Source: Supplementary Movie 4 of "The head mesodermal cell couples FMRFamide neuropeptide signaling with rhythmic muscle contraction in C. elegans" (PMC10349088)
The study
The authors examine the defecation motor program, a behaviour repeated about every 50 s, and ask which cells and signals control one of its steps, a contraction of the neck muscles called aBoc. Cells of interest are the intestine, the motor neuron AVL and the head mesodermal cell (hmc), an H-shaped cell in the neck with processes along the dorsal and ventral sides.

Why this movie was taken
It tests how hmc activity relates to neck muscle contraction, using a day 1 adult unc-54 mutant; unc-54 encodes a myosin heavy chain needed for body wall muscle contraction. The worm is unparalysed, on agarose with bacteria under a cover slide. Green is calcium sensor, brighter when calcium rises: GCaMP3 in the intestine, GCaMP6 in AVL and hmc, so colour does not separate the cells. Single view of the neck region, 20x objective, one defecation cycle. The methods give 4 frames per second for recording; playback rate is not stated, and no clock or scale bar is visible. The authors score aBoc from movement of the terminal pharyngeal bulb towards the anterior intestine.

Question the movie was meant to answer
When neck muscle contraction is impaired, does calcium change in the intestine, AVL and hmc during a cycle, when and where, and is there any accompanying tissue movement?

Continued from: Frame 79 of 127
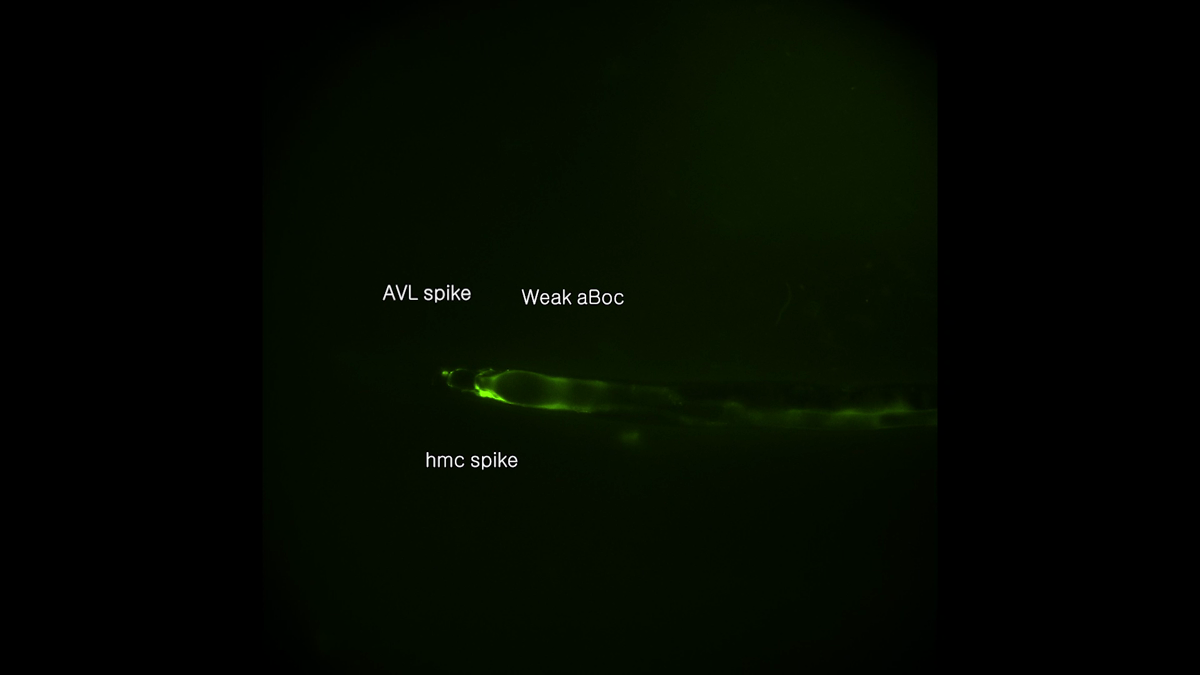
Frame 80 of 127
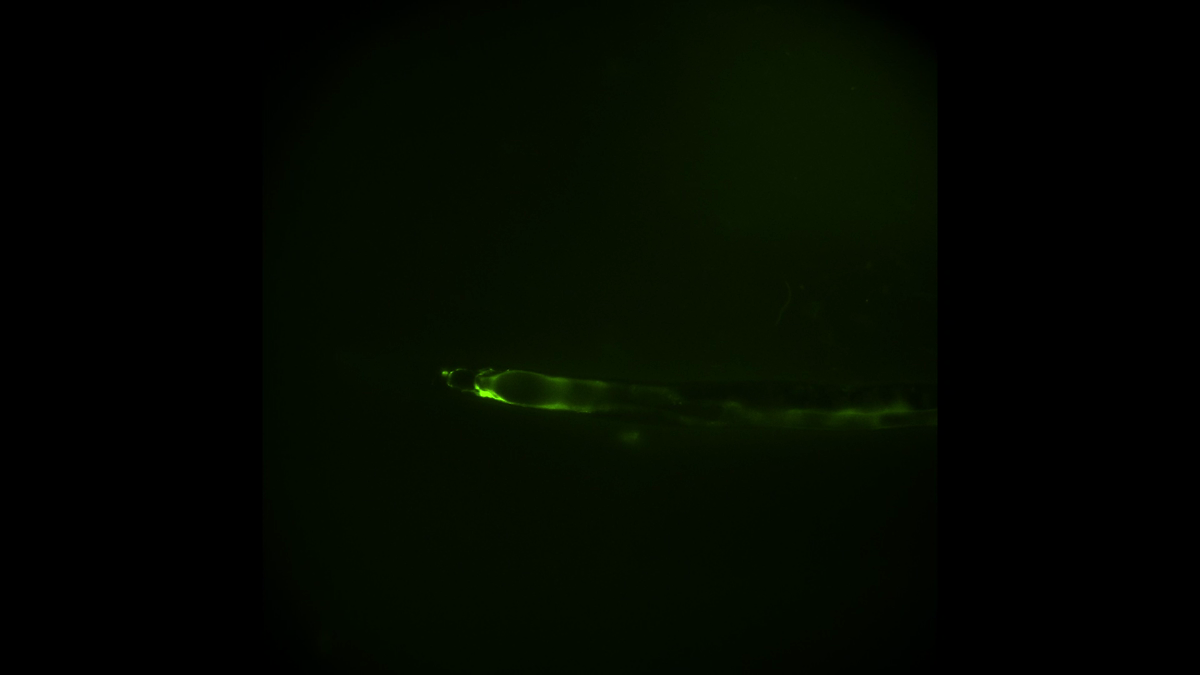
The head cells and intestine hold essentially the same state over this single-frame step. The authors' spike and weak aBoc captions disappear, but the probable hmc body, the fine strands around the dark gap and the AVL spot keep their GCaMP6 brightness, so the end of the labels does not mark the end of the calcium signals. Any further decay in gut GCaMP3 is too small to separate from flicker between neighbouring frames.

The AVL spot and the gut's front tip also stay in place. The neck therefore shows neither a new pull nor a sudden release, and any relaxation of the small earlier displacement must be slower than this interval. The abrupt head burst and its persistent glow fit a fast calcium entry followed by slower clearance, with sensor kinetics possibly adding to the tail. One step cannot tell whether hmc is still being excited or is only recovering.

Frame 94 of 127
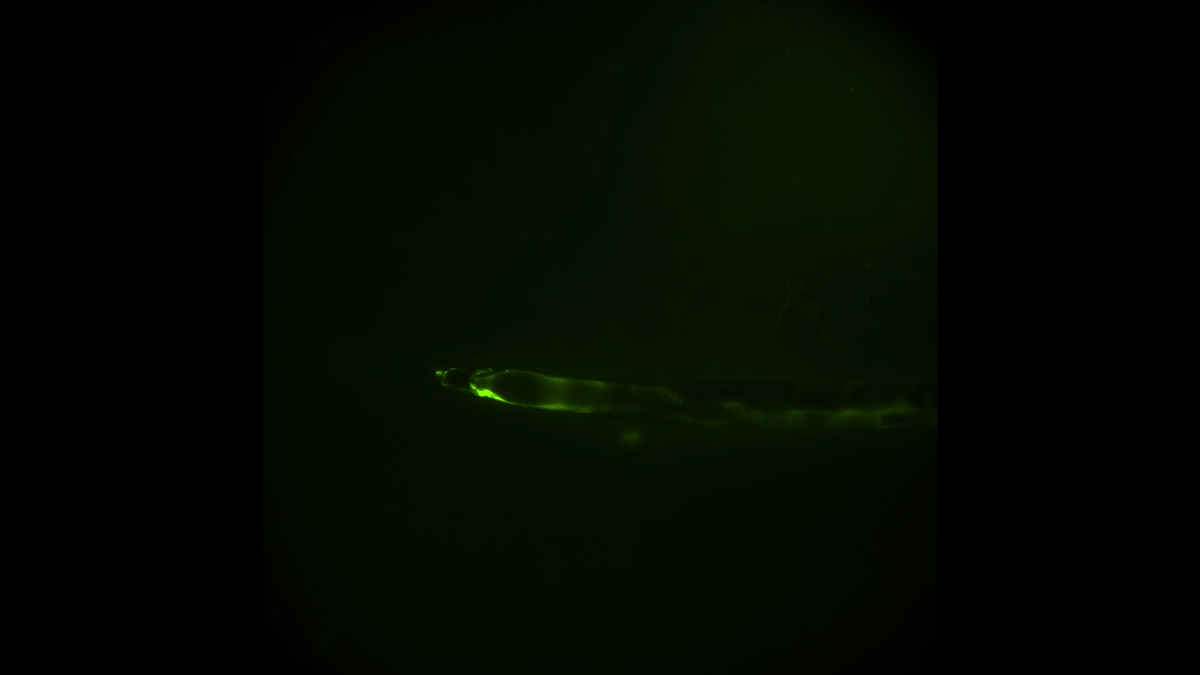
The neck is now relaxing from its weak contraction while the head cells keep most of their calcium signal. The AVL spot and the strands around the dark gap slide back toward the head, mostly early in the interval and then only slowly, so that AVL has undone about half of its earlier pull. The gut's front tip follows by a smaller amount, distant gut edges slightly back the opposite way, and the faint patch beside it stays in place. This reversal strengthens the case that the earlier shift was a real, weak aBoc rather than drift of the whole worm. The muscles are probably losing tension as elastic tissue restores their length.

The probable hmc body stays bright, although saturation could hide some decline, and AVL dims only a little. The hmc glow therefore persists while the pull is released. Either its calcium is cleared slowly, with GCaMP6 decay adding to the tail, or muscle excitation ends before hmc recovers; muscle calcium is not reported here.

The intestine keeps fading, now mainly around the front of the oval; distant gut is already close to rest.

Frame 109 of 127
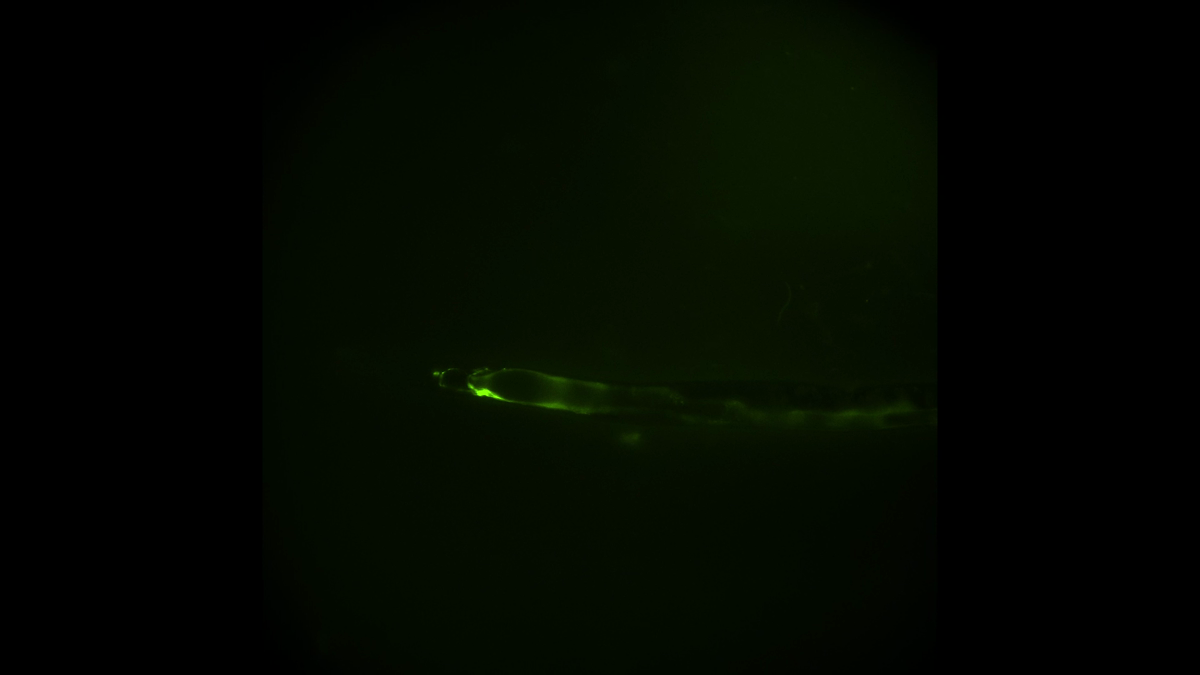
The head cells are now clearly recovering. GCaMP6 declines gradually in the probable hmc body, whose brightest part shrinks toward a compact core, and the fine strands around the dark gap become fainter. The AVL spot continues its slow dimming. Calcium is therefore probably being cleared from hmc and AVL, much more slowly than it rose, although slow sensor decay would stretch this tail. The hmc body is still well above its undetectable level before the spike, so recovery is incomplete.

The neck makes no new pull. The AVL spot and the gut's front tip creep farther toward the head, about half as far as they did in the previous interval, which fits the last of the elastic relaxation; a small sideways shift of the whole gut adds to the change. AVL ends where it lay in the first image, so the tissue has recovered its starting length there. The visible hmc decline thus comes mostly as the weak aBoc finishes reversing, though saturation may have hidden an earlier start.

Intestinal GCaMP3 falls only a little more, mainly in the foremost wall of the oval. Distant gut hardly changes, as its cells are near resting calcium.

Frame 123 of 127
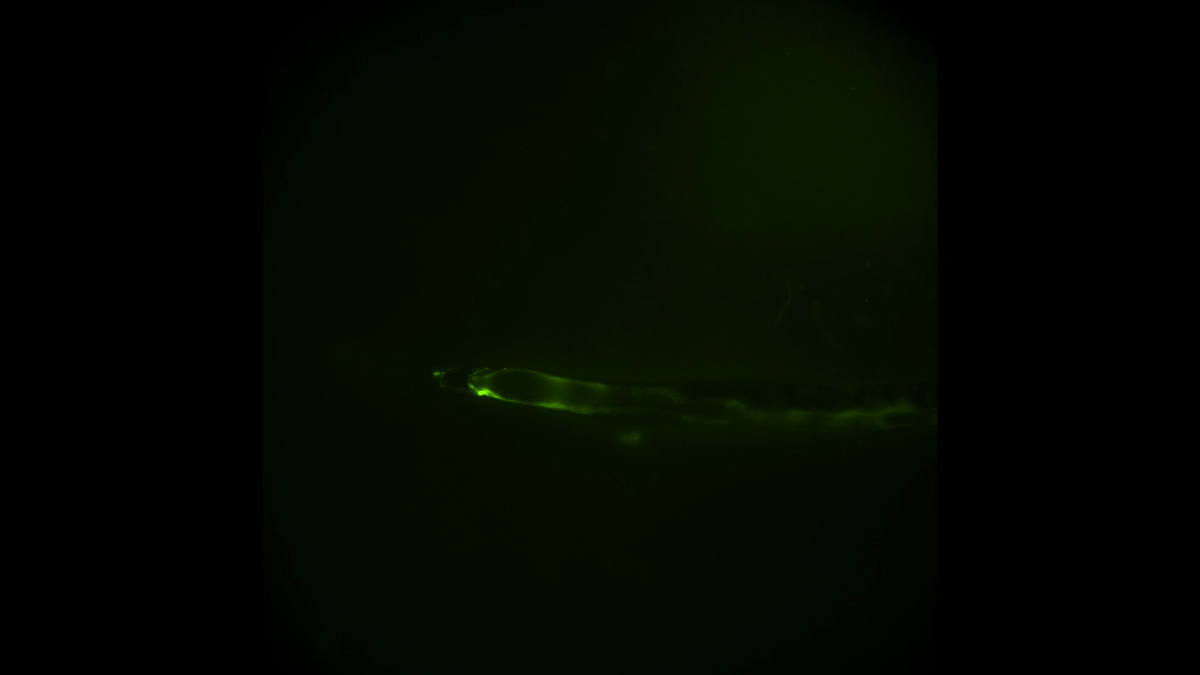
The probable hmc body keeps clearing calcium while the neck stays at rest. Its GCaMP6 signal falls gradually and contracts to a small core, its tail along the gut wall thins, and the strands around the dark gap grow fainter. The AVL spot also dims slightly but remains visible. Neither cell rebounds, so no second excitation is evident, and hmc is still above its pre-spike level, through slow calcium removal, sensor decay or both.

The AVL spot and the gut's front tip hold position, so the weak aBoc is over. Intestinal GCaMP3 falls only slightly more, suggesting its cells are near rest before the next cycle.

Across this cycle, the intestine, AVL and probably hmc all raised calcium despite the myosin defect, with only a small, reversible neck pull. Strong contraction is therefore not needed for the hmc rise, although this movie alone cannot show that hmc drives the muscle.

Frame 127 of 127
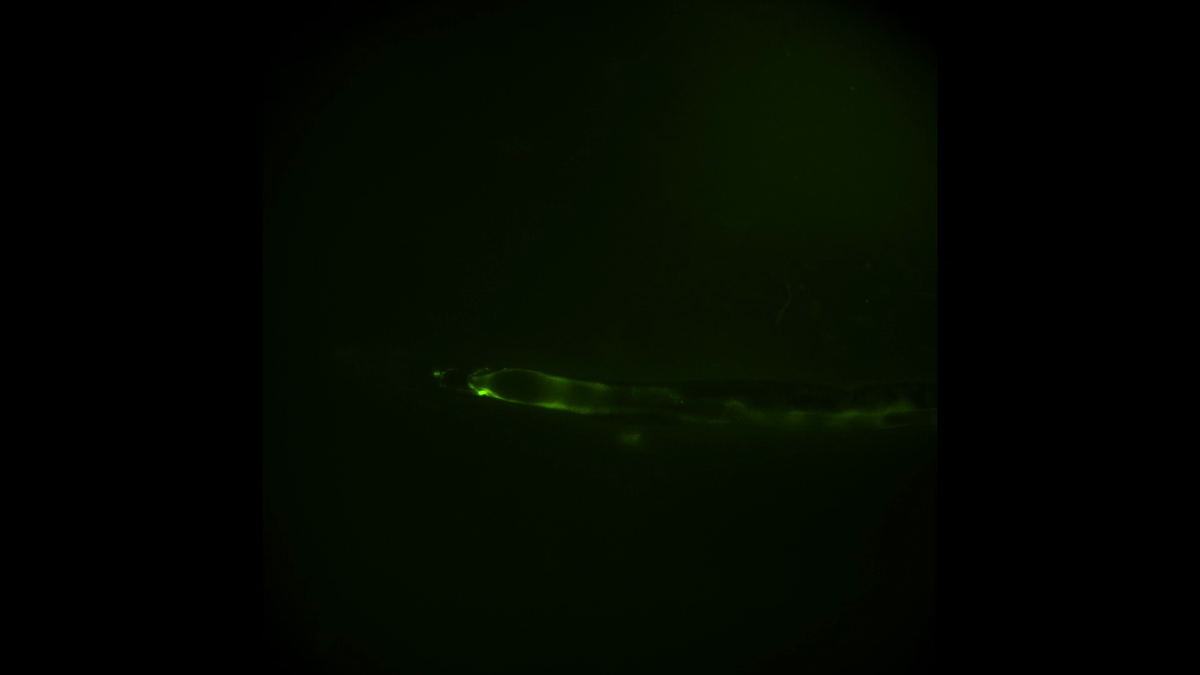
The neck system stays in late recovery as the movie ends, with no new excitation or contraction. The probable hmc body goes on losing GCaMP6 signal even over these last few frames, its bright core shrinking visibly, and the strands around the dark gap, probably hmc or AVL processes, look slightly fainter. The AVL spot dims slightly and remains visible. This is consistent with slow calcium clearance, slow sensor decay or both, and hmc has not yet returned to its undetectable pre-spike level.

Intestinal GCaMP3 holds steady, so its cells are probably near rest, with the next pacemaker rise not yet begun. The gut tip and AVL spot hold their places, and the small pull does not recur while hmc is still lit. The remaining hmc signal is thus not accompanied by visible contraction in this weakened muscle, but it may be mostly sensor decay, so it does not set how much hmc activity the muscle needs. The recording ends too soon to show hmc's full recovery.

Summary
The intestine paces the defecation program. In other work, its calcium rise releases NLP-40, which excites AVL (PMC9120479); hmc is coupled to nearby muscle by gap junctions (PMC12377808). Frames 1–18 are a title card. After that a new image appears about every 2.25 frames, roughly 49 in all, so at 4 recorded images per second the cycle shown lasts about 12 s.

The intestine was near rest at frame 19. The ring behind the front rose first (frame 28), peaked near frames 37–40, then faded, while a distant patch rose late (frames 42–46) and the foremost cells later still (frames 46–62). AVL brightened at frame 58, about 3 s after the gut's steep rise, and the probable hmc body flared one image later, at frame 60. AVL then moved back toward the gut until frame 71, held there to about frame 80, had half returned by frame 94 and was back at its frame 19 position by about frame 103. The distant intestine had nearly recovered by frame 94. AVL dimmed gradually from about frame 67; hmc faded visibly from about frame 94 and was still lit at frame 127. The unc-54 defect therefore left signalling active while muscle force was probably weak, and no second response appeared.

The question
Mostly answered. Calcium changes despite impaired contraction: first in the intestine (from frame 28), then in AVL (58) and probably hmc (60). The captions at frame 53 precede both. AVL leads hmc by one image, about 0.25 s, which fits AVL acting upstream, though one event at this sampling cannot prove it. Strong contraction is not required for the hmc spike, which comes as movement is only beginning; weak contraction or stretch is not excluded. The accompanying movement is modest (frames 58–71), nearly half the dark gap's length at AVL, and the gut beside it stays in place. The movie caption calls it weak aBoc, while the supplementary legend says the spikes were not followed by aBoc. I infer it from AVL and the gut tip, because the terminal bulb is unlabelled. In the companion frpr-17 movie AVL brightens without a flare in the opposite cell, and in wild type both light up, which supports the hmc identification. One worm without an hmc manipulation cannot show that hmc drives the muscle.

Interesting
First, intestinal cells follow different time courses: the ring behind the front leads and fades while distant and foremost cells still brighten (frames 42–60). Calcium is usually described as travelling from posterior to anterior (PMC9374441), so release here may not be one simple sweep. I am fairly sure of the pattern, which holds relative to resting signal, less of its cause. Whole-gut ratiometric imaging could test it.

Second, probable hmc signal persists while the neck pull is released (frames 80–103). Calcium may clear slowly, or muscle may stop responding first. I am confident in the persistence, but sensor decay may prolong it and saturation may hide an earlier decline. Imaging hmc and neck muscle calcium together, with faster sensors and lower exposure, would separate these.

Third, the visible tissue lengthens before it shortens. AVL drifts headward (frames 19–44) while distant gut moves slightly tailward; from frame 58 both reverse, around gut that stays still. A weak posterior contraction could stretch the tissue first, so about a third of AVL's later "pull" may be return. Opposite movements argue against drift, but the tail is not seen. Brightfield tracking of bulb, gut and tail over many cycles could test this.

